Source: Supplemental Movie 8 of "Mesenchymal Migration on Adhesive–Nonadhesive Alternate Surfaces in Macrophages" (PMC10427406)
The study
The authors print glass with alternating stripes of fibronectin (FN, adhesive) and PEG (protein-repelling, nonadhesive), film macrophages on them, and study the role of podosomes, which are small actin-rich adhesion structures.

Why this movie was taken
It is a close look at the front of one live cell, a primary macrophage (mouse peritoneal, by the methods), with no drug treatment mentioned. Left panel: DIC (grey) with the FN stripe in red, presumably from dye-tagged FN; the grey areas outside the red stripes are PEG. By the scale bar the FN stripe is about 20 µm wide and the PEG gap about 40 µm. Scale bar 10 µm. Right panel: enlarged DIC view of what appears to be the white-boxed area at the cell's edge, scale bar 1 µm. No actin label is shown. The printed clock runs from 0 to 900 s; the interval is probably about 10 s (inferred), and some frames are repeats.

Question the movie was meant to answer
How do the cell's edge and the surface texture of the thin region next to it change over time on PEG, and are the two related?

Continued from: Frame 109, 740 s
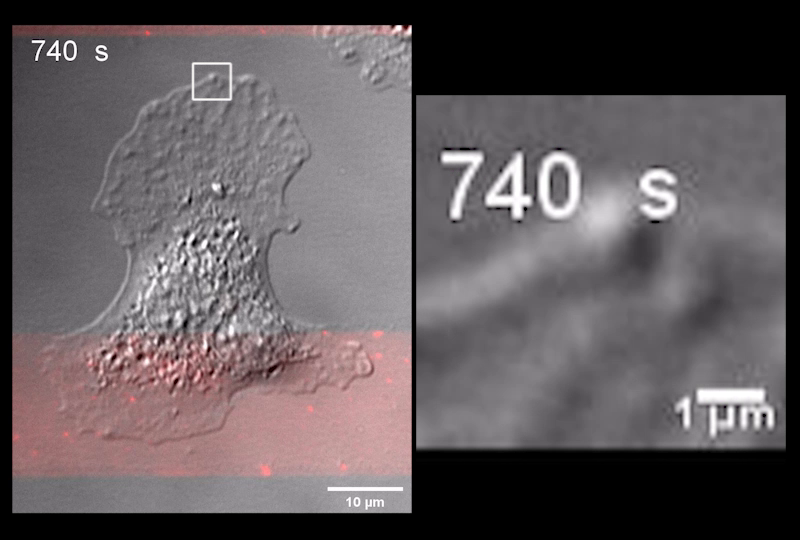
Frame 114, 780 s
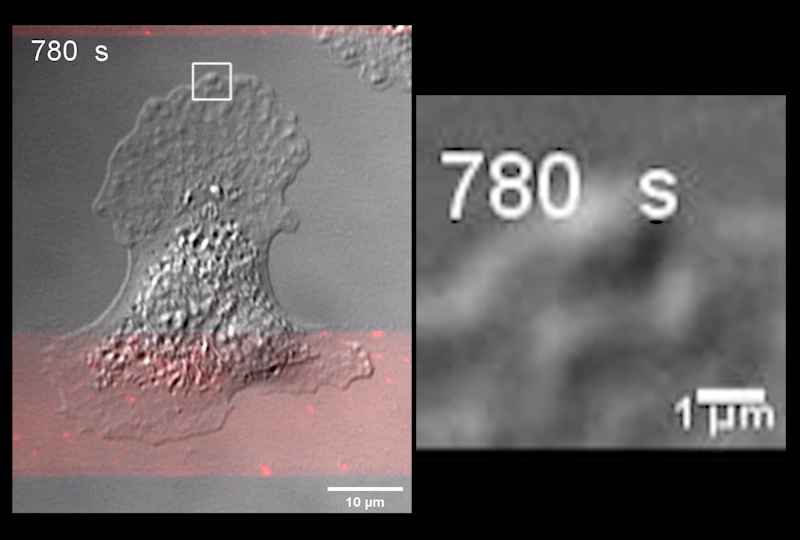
The macrophage turns its pointed front into a broader protrusion, repeating the rise-then-spread sequence of 180 to 220 s and 450 to 470 s. The knot is still compact at 750 s, then grows diffuse as its edge moves only about 0.1 µm further over PEG. The stretch beside it gains most, up to about 0.4 µm, while the most distant flank holds or slips back slightly. Actin assembly spreading from a focus would fit, as would a ruffle flattening.

The dip stays within about 0.2 µm of its place as the knot advances, so it is probably more than the knot's shaded back, as I suggested at 740 s. Beside it, a bump about 0.7 µm across sharpens by 750 s and barely moves through 780 s. Half a minute at this drift rate cannot show anchorage, so a podosome is possible but not favoured. A second bump emerges nearly 2 µm away, and a faint bridge links them, so an actin bundle or fold also fits. Relief across the cell is briefly crisper around 760 s, on fibronectin as well as PEG, which points to focus rather than new structures.

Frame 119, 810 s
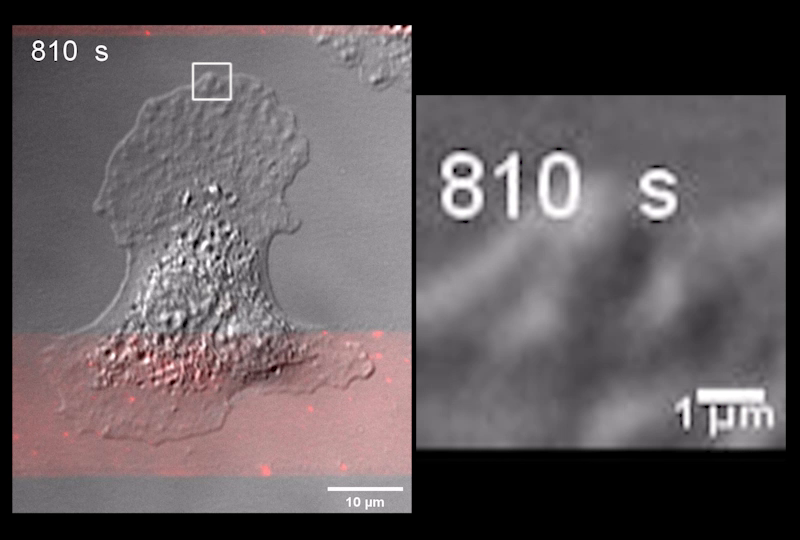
The macrophage shifts its advance from the knot to the neighbouring flank. The flank gains about 0.3 µm over PEG, mostly by 800 s, and its curved rim straightens, while the knot loses relief and the tip barely moves. Spread of actin assembly away from the former focus could do this, as could membrane tension smoothing the edge. The opposite flank gains relief without clear advance.

Behind the rim, the faint bridge between the two bumps disappears by 790 s, leaving separate spots about 1.8 µm apart. This weakens a single bundle or fold linking them and favours podosome-like units. However, by 800 to 810 s both bumps drift roughly 0.25 µm sideways together, as does the fading dip between them, and the inner bump elongates. I would therefore treat them as parts of one moving sheet rather than firmly anchored spots. Another ridge rises further back. The inner bump sharpens as the nearby flank moves, so neither clearly leads.

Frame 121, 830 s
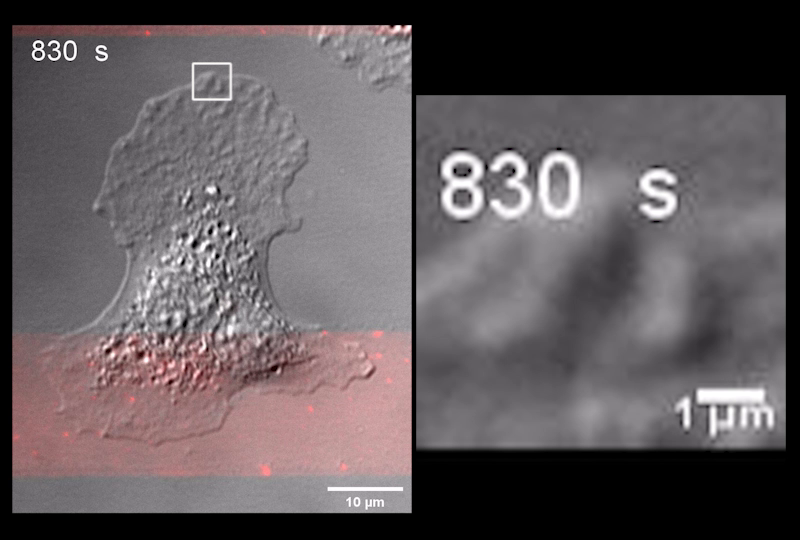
The macrophage keeps feeding its advance into the flank that took over at 800 s, which gains roughly 0.3 µm more over PEG while its bright rim softens into a low, diffuse margin. Actin assembly spreading along the edge would fit, as would a ruffle flattening forward. The opposite flank holds and loses the relief it had just gained.

Behind the rim, the two bumps part company. The bump nearer the advancing flank shifts about half a micrometre away from its neighbour, mostly by 820 s, and blurs into a broad ridge. The other stays within about 0.2 µm but lengthens to well over 1 µm, and the furrow between them darkens. I was therefore wrong at 810 s to treat them as parts of one sheet moving together. The steadier bump could be locally anchored, but its elongation suits an actin bundle or tensed fold better than a single podosome. Displacement accompanies the flank's advance, so the sheet may be stretching locally; neither change clearly leads.

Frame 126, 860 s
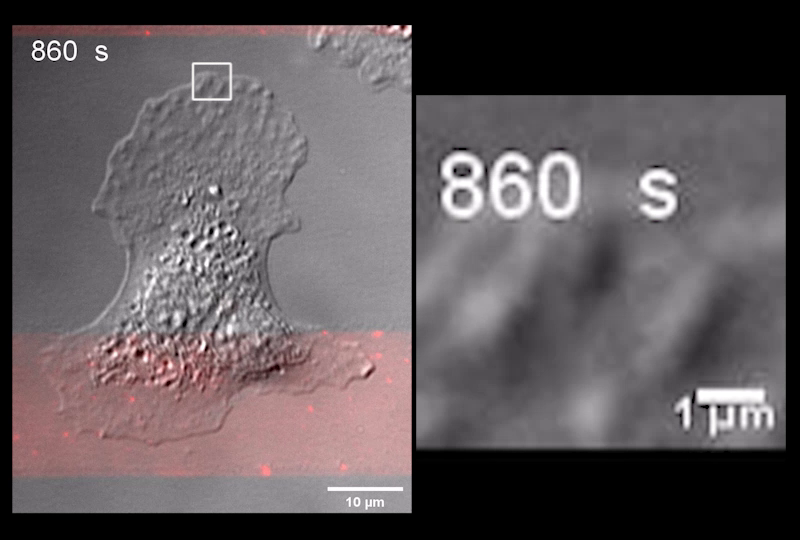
The macrophage reorganises the relief behind its front while adding only a little ground over PEG. The flank that has led since 800 s gains perhaps another 0.3 µm where its margin is visible, while the opposite flank holds or slips back slightly and regains a brighter rim, probably from thickening or lifting.

Behind the rim, the furrow splits by 850 to 860 s into a compact outer patch and a dark side to the bump nearer the advancing flank. That bump, blurred at 830 s, re-condenses to under 1 µm and stays within about 0.1 µm from 840 s, as a podosome might. The neighbour I called steadier at 830 s now broadens, then narrows into an oblique ridge, its dark side shifting 0.3 to 0.4 µm, so local anchorage there looks unlikely. The roughly parallel slant of both structures also suits actin bundles or tension wrinkles. Texture changes more than the edge does, again indicating loose coupling.

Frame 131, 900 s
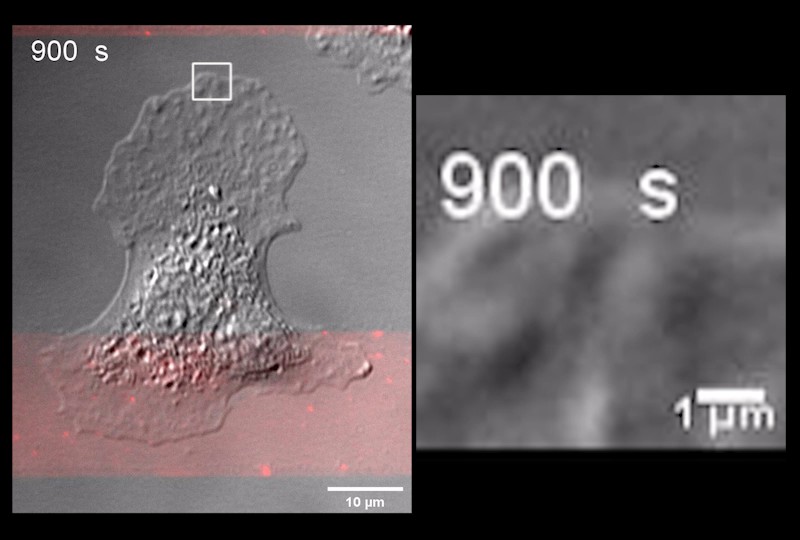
The macrophage ends the movie still reorganising the relief behind its front, while the front hardly advances over PEG. The flank that has led gains at most 0.1 to 0.2 µm, and its rim separates from the bumps behind it by a thin trough; the opposite flank holds or slips back slightly.

The oblique ridge softens at 870 s and is lost by 880 s. A new ridge nearer the tip appears by 890 s, and by 900 s it runs radially from a persistent spot deeper in the sheet almost to the rim. The bump I likened to a podosome at 860 s elongates, then fades by 900 s, weakening that reading, although its dark side stays within about 0.1 µm after 880 s. Transient actin bundles or tension folds fit better; podosomes remain possible without an actin label.

Near the neck, the knob thins to a finger again as membrane below draws in. Across the movie, texture and small advances often coincided, but neither consistently led.

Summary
The macrophage stays anchored on fibronectin while a thin, vesicle-free lamella explores PEG. There is no actin label, so its molecular workings are inferred: probably branched actin growth at the rim, opposed by inward flow, membrane tension and contraction. In a companion movie from the same study, the Arp2/3 inhibitor CK-666 makes a cell's sheet over PEG withdraw to the stripe within about 85 min, which supports a role for branched actin.

The boxed front gains about 1.3 to 2.5 µm in 900 s through uneven local steps. Most of the tip side's gain is made by 550 s, with a surge of about 0.6 µm in 20 s at 450 to 470 s; one flank makes much of its gain after 780 s. Knots on the rim repeatedly rise and then spread into a lower, broader margin (about 170 to 220, 430 to 470 and 740 to 780 s). Meanwhile relief throughout the lamella creeps toward the body at roughly 0.1 to 0.3 µm per minute, and relief in the lamella on fibronectin creeps the opposite way, also toward the body. This resembles the slow actin flow of the lamellum in other cells (PMC2535565). The fibronectin-side margin draws in by about half a micrometre or more.

Fresh relief keeps appearing roughly 1 µm behind the edge. It changes between roundish bumps, radial ridges and an arc, usually within a minute or two. Macrophage podosomes elsewhere last about ten minutes on average (PMC5802837), so many of these features are more likely actin bundles or membrane folds, although podosomes are not excluded.

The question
The movie answers this partly. It shows clearly that the edge advances over PEG in local steps and that the textured zone moves out with it: relief occupies areas at 390, 550 and 900 s that were bare PEG at 0 s. Because individual features drift inward or stay put, the zone advances by forming new relief near the edge, not by carrying old relief forward.

Their order varies. Relief precedes a bulge at 60 to 90 s, follows spreading at 220 to 300 s, and builds together with protrusion at 720 to 740 s. Texture also reorganises with little advance at 550 to 600, 690 to 710 and 860 to 900 s. The two are therefore related in space and often coincide, but neither consistently leads. One small region of one unlabelled cell cannot establish cause or identify the bumps as podosomes.

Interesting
1. Rim relief peaks near 180, 330 to 340, 430 and 740 to 750 s, so the intervals range from about 90 to 320 s. The front is pulsatile but not clearly periodic, and the 330 s peak came without matching advance of its own stretch. Longer edge kymographs with LifeAct would test whether pulses of actin assembly drive the steps.

2. Beside the neck, a lobe becomes a knob whose tip moves outward by about 2 µm, mostly by 570 s, while membrane beside it draws in by about 1 µm. It is then nearly still. So a small protrusion persists over PEG as its surroundings retract. The movement is clear; whether a local attachment or stiff internal actin holds the knob is uncertain. Interference reflection or TIRF imaging of vinculin, plus myosin inhibition, would help.

3. A neighbouring macrophage near the next stripe also lies over PEG. Its margin spreads roughly 4 to 5 µm sideways near the stripe border, much of it after 700 s, while the edge facing our cell draws back by about 1 µm. It therefore redistributes over PEG rather than simply crossing it. Fibronectin residue mapping and integrin blocking across many cells would show whether adsorbed protein helps such spreading.

